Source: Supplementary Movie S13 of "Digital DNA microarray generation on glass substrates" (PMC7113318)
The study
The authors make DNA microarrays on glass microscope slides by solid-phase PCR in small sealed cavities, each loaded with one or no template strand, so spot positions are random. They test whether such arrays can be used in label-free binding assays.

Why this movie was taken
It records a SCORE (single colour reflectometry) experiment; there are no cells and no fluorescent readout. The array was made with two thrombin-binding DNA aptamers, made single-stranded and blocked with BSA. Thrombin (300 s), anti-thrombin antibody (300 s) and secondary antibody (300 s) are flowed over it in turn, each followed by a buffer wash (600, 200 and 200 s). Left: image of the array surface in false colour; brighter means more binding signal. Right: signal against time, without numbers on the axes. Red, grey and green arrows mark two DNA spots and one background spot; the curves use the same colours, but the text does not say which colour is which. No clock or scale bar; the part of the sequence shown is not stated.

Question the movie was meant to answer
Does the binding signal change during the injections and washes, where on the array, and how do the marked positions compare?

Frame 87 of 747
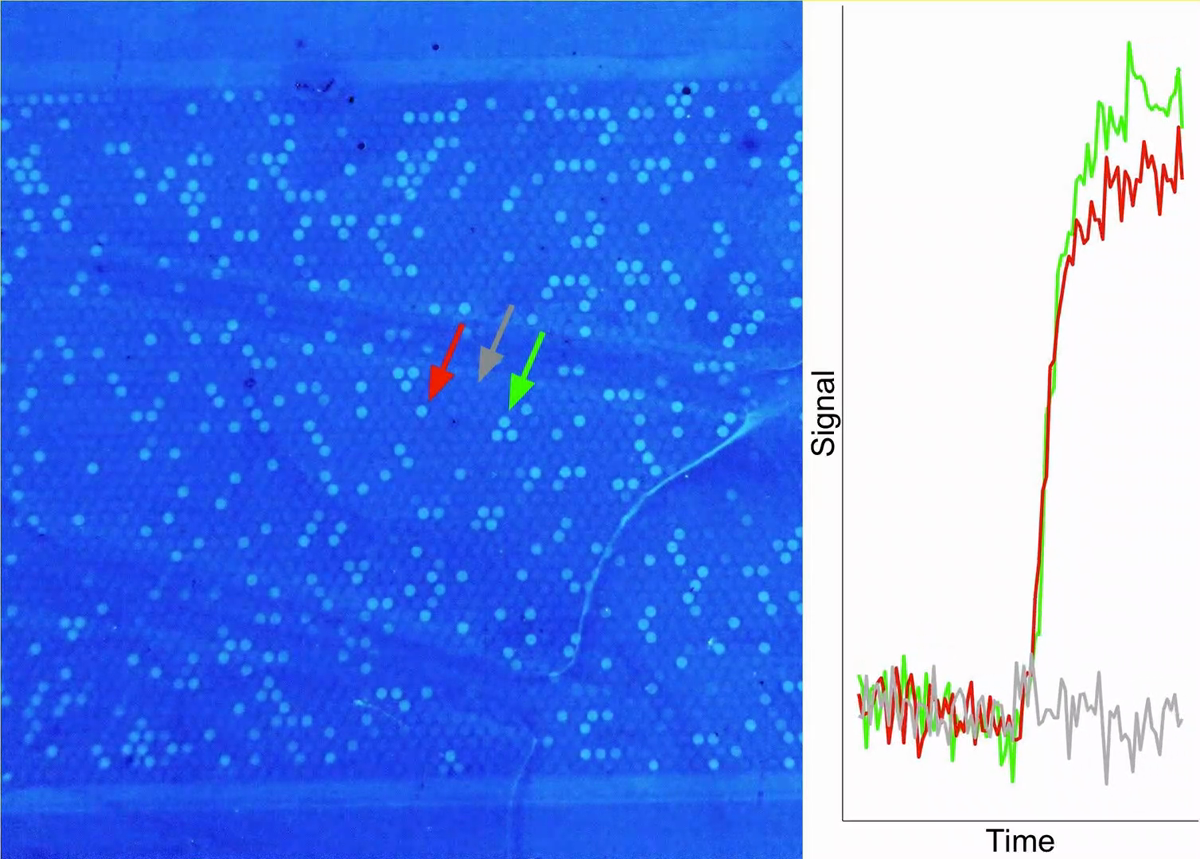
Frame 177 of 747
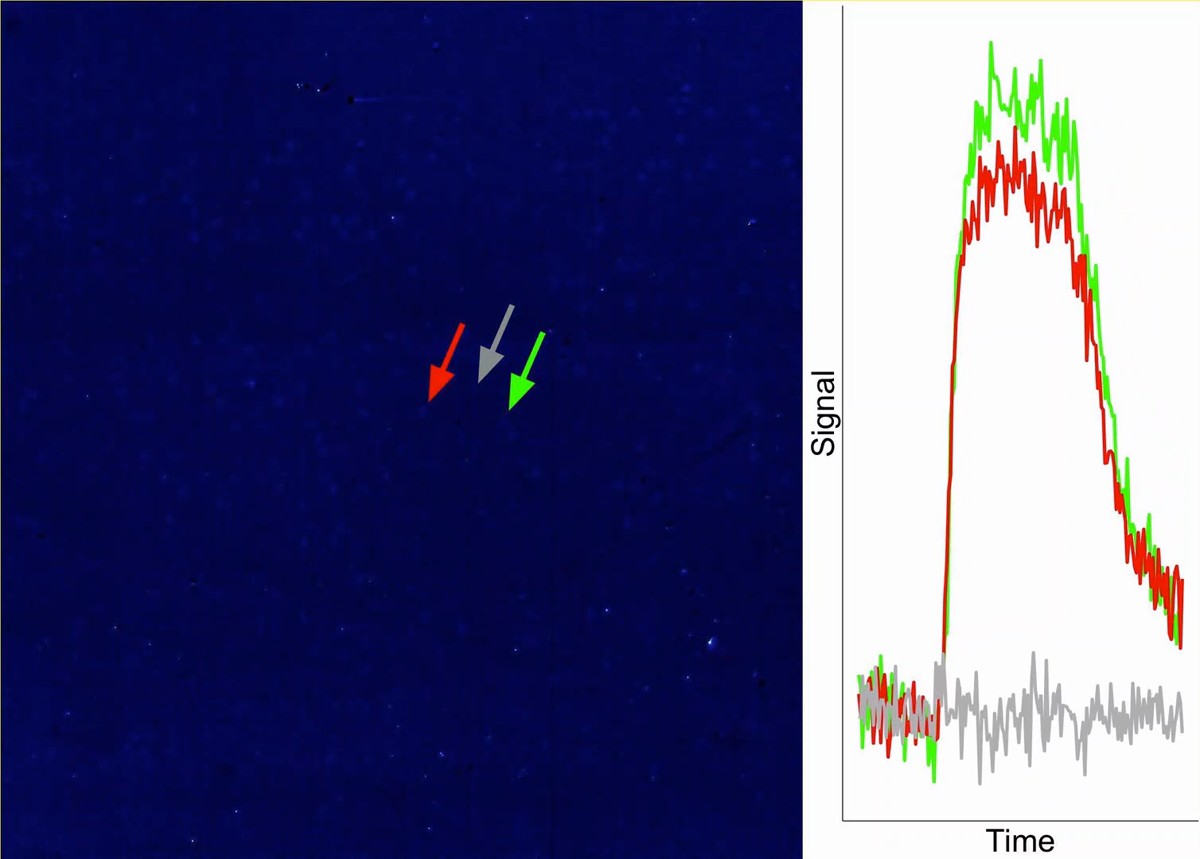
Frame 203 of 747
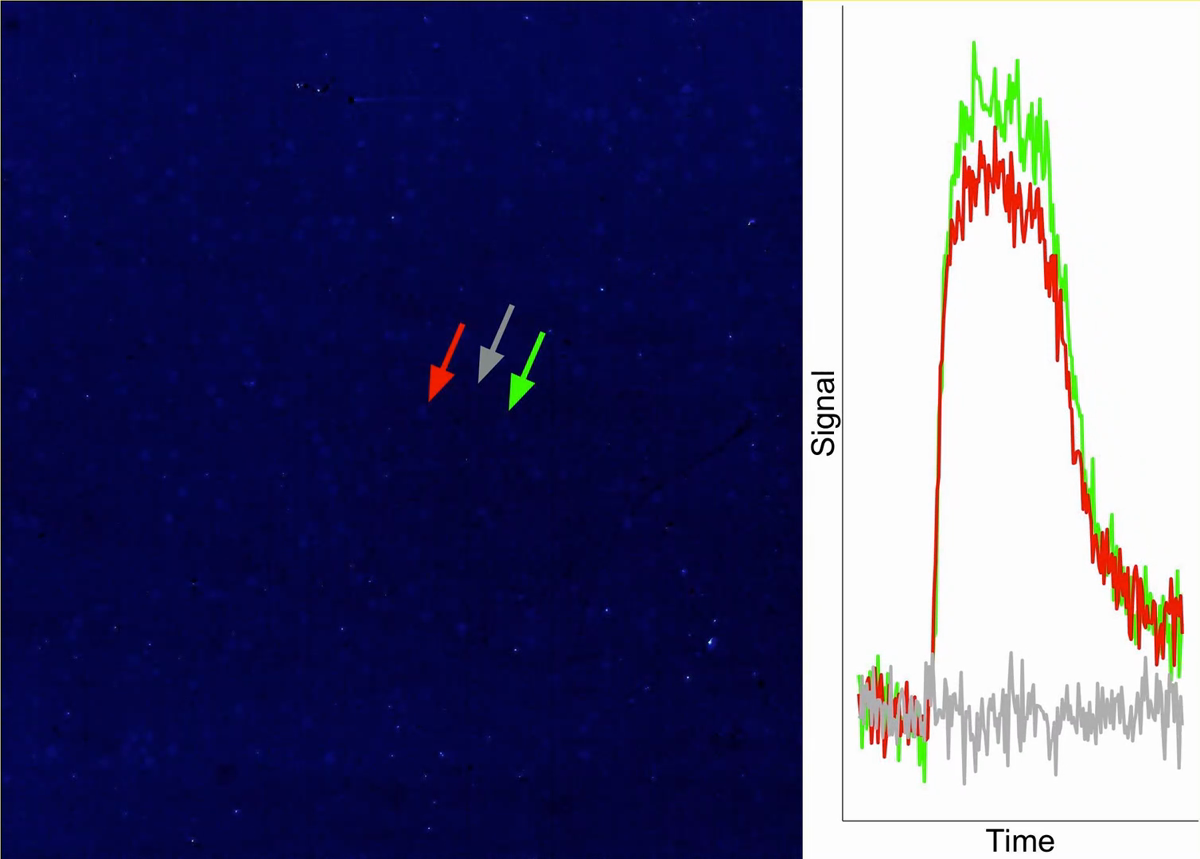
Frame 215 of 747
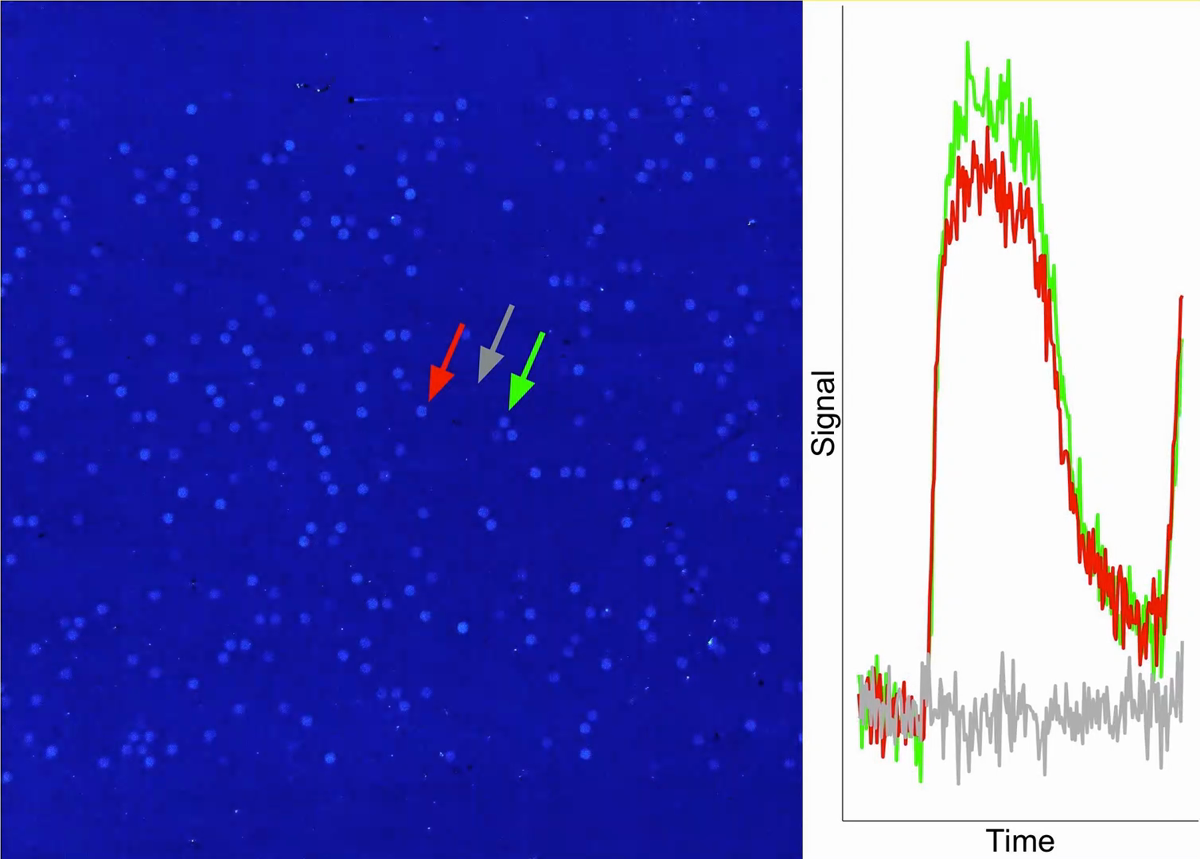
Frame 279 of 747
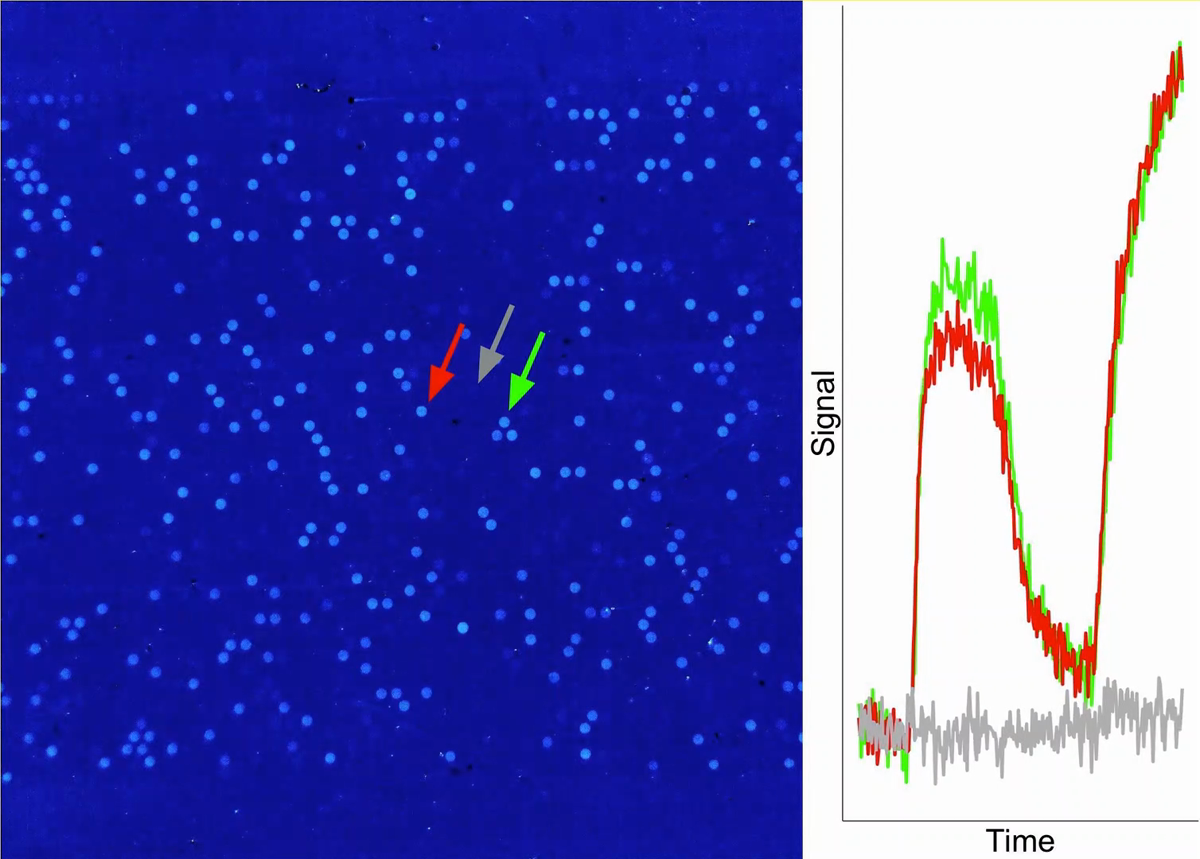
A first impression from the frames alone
DNA spots split into two functional classes after the first wash, and only one accepts antibody. Frames show an irregular set of spots lighting up at similar strength in the first step (frames 57-87). A large minority (about 180 of 470 in the notes) then fades completely by about frame 177 and stays nearly dark during the second rise. The rest load strongly. Established knowledge: thrombin aptamers against different exosites can differ in affinity. Inference: the classes are the two aptamers, so the array sorts clonal spots by off-rate without sequencing or labels. Unequal DNA density, or an antibody epitope hidden by one aptamer, are rivals. The fine intermixing argues against a flow or illumination cause.

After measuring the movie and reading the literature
One DNA array, two kinds of thrombin-binding spot
On one chip with two thrombin-binding DNA sequences scattered at random, 436 clearly filled spots catch thrombin and lose most of it on washing, but 260 keep a small remainder and then load antibody heavily while 154 stay almost dark and 22 fall between, probably because the two sequences release thrombin at different rates.

The deciding test was not done: no sequence-specific probe was run on this slide, there is no single-aptamer array and no second movie. What follows concerns one array.

The array carries two thrombin-binding DNA sequences, each meant to be copied from a single template in its own cavity. Of 436 spots that clearly bind thrombin, 260 end strong, 154 weak and 22 between. The thrombin step itself gives one broad group. Strong spots do bind somewhat more thrombin, but spots matched for thrombin signal (115 and 66) still end eightfold apart, so DNA amount is not the main cause. The kinds are intermixed (59% like neighbours, 53% expected, p=0.11).

The first reader's description needs correction. Strong spots do not simply hold their thrombin. Both kinds lose most of it together, about as fast as the background falls, so fluid exchange probably sets the visible decay (inference). They differ in a small remainder. Read from raw colour before antibody acts, it assigns 401 of 414 spots correctly when tested on held-out halves. It also tracks antibody loading inside each class (Spearman 0.70 and 0.44).

Some measurements went the other way. The wash remainder alone is only weakly, and in some windows not, two groups; the clear gap comes with antibody. Weak spots sink below empty sites late in the wash, so the true zero is uncertain. Antibody gain is about seven times the remainder, so several antibodies per thrombin, rebinding or a baseline error must contribute. A hidden epitope on one aptamer's complex could add to the contrast.

Identity is inferred. Published 15-mer off-rates, 0.05 to 0.7 per second, predict full loss within the 600 s wash, and the 29-mer binds tighter in one direct comparison. The strong share, 0.628, agrees with the 29-mer share on the paper's other probed slides, 0.631, but moves from 0.48 to 0.75 with the cut-off, so it is weak support. A related array from the same group showed only a slight end-point difference. I commit to weak = 15-mer, strong = 29-mer, about 80%.

The paper's endpoint image shows the dim spots, but the passages read do not discuss them, and both plotted spots are strong. Aptamers differing in off-rate are well known, and clonal clusters have been ranked by off-rate with sequencing. What remains is a label-free split of spots on a randomly loaded array, unremarked in a published movie. Probing the same slide would settle it.

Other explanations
1) DNA density or PCR yield: for, strong spots bind more thrombin (AUC 0.85) and end signal rises with thrombin within each class (rho 0.46, 0.67); against, at matched thrombin signal the end signals differ eightfold. As the main cause, 0.06. 2) Antibody epitope hidden on one aptamer: cannot be tested here; against being needed, the weak class already has no positive remainder before antibody; for a contribution, the antibody split is much cleaner than the wash split. As the main cause of low loading, 0.18. 3) Weak class holds DNA that binds thrombin only weakly or non-specifically (misfolded or incompletely single-stranded 15-mer, off-target product): not excluded without probes, 0.12. 4) Flow, illumination or leakage: against, fine intermixing and the same split in the interior (176 strong, 105 weak, 14 intermediate); for, a small left-right gradient. 0.02. 5) Display or compression artefact: against, the uncalibrated contrast gives the same separation and the paper's endpoint figure shows the dim spots; the late negative contrast of weak spots may be partly such an effect. 0.02.

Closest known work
Nearest: PMC6763488 (opened, passages), same group, same three-step SCORE assay on two thrombin-aptamer spot sets; reports binding to both, one slightly stronger at end point. Left as new: per-spot classes seen through the wash on a randomly loaded array, with one class nearly dark to antibody. Its movies could not be opened. PMC8431662 (opened, passages): off-rates of clonal aptamer clusters on sequencers, by fluorescence and with sequencing; the nearest general idea. PMC6718989 (opened, passages): 15-mer off-rate about 0.05 per s, 0.28 in reverse orientation; no 29-mer comparison seen. PMC11827629 (opened, passages): HD1 off-rate 0.7 per s; exosite I aptamers only. PMC6391317 (opened, passages): HD22 tighter than HD1, in solution. PMC3775802 (opened): SPR imaging of one heparin-site aptamer. PMC3231252 (opened, passages): 15-mer capture, 29-mer detection microarray. PMC13604723 (opened, passages): ranks thrombin aptamers by wash retention; not spatial.

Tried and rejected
First calibration (blue plus green) failed, rms 1.86; replaced by a path along the palette. One run returned nothing and was redone. Autocorrelation pitch (10 px) failed and its well count is not used; neighbour distances give 14.8 px and about 2,950 wells. The wash window 187-203 was replaced because antibody begins to act near frame 201. Bimodality of the wash fraction alone was tested and not clearly found. Per-class off-rates as the cause of the visible decay were rejected, as both fast phases are alike. Spatial clustering was not found (p=0.11). The composition match was downgraded because it moves with the cut-off. The claim that the array flags wells holding both sequences was dropped: 22 vs 17 fits, but these spots also bind less thrombin than strong ones.

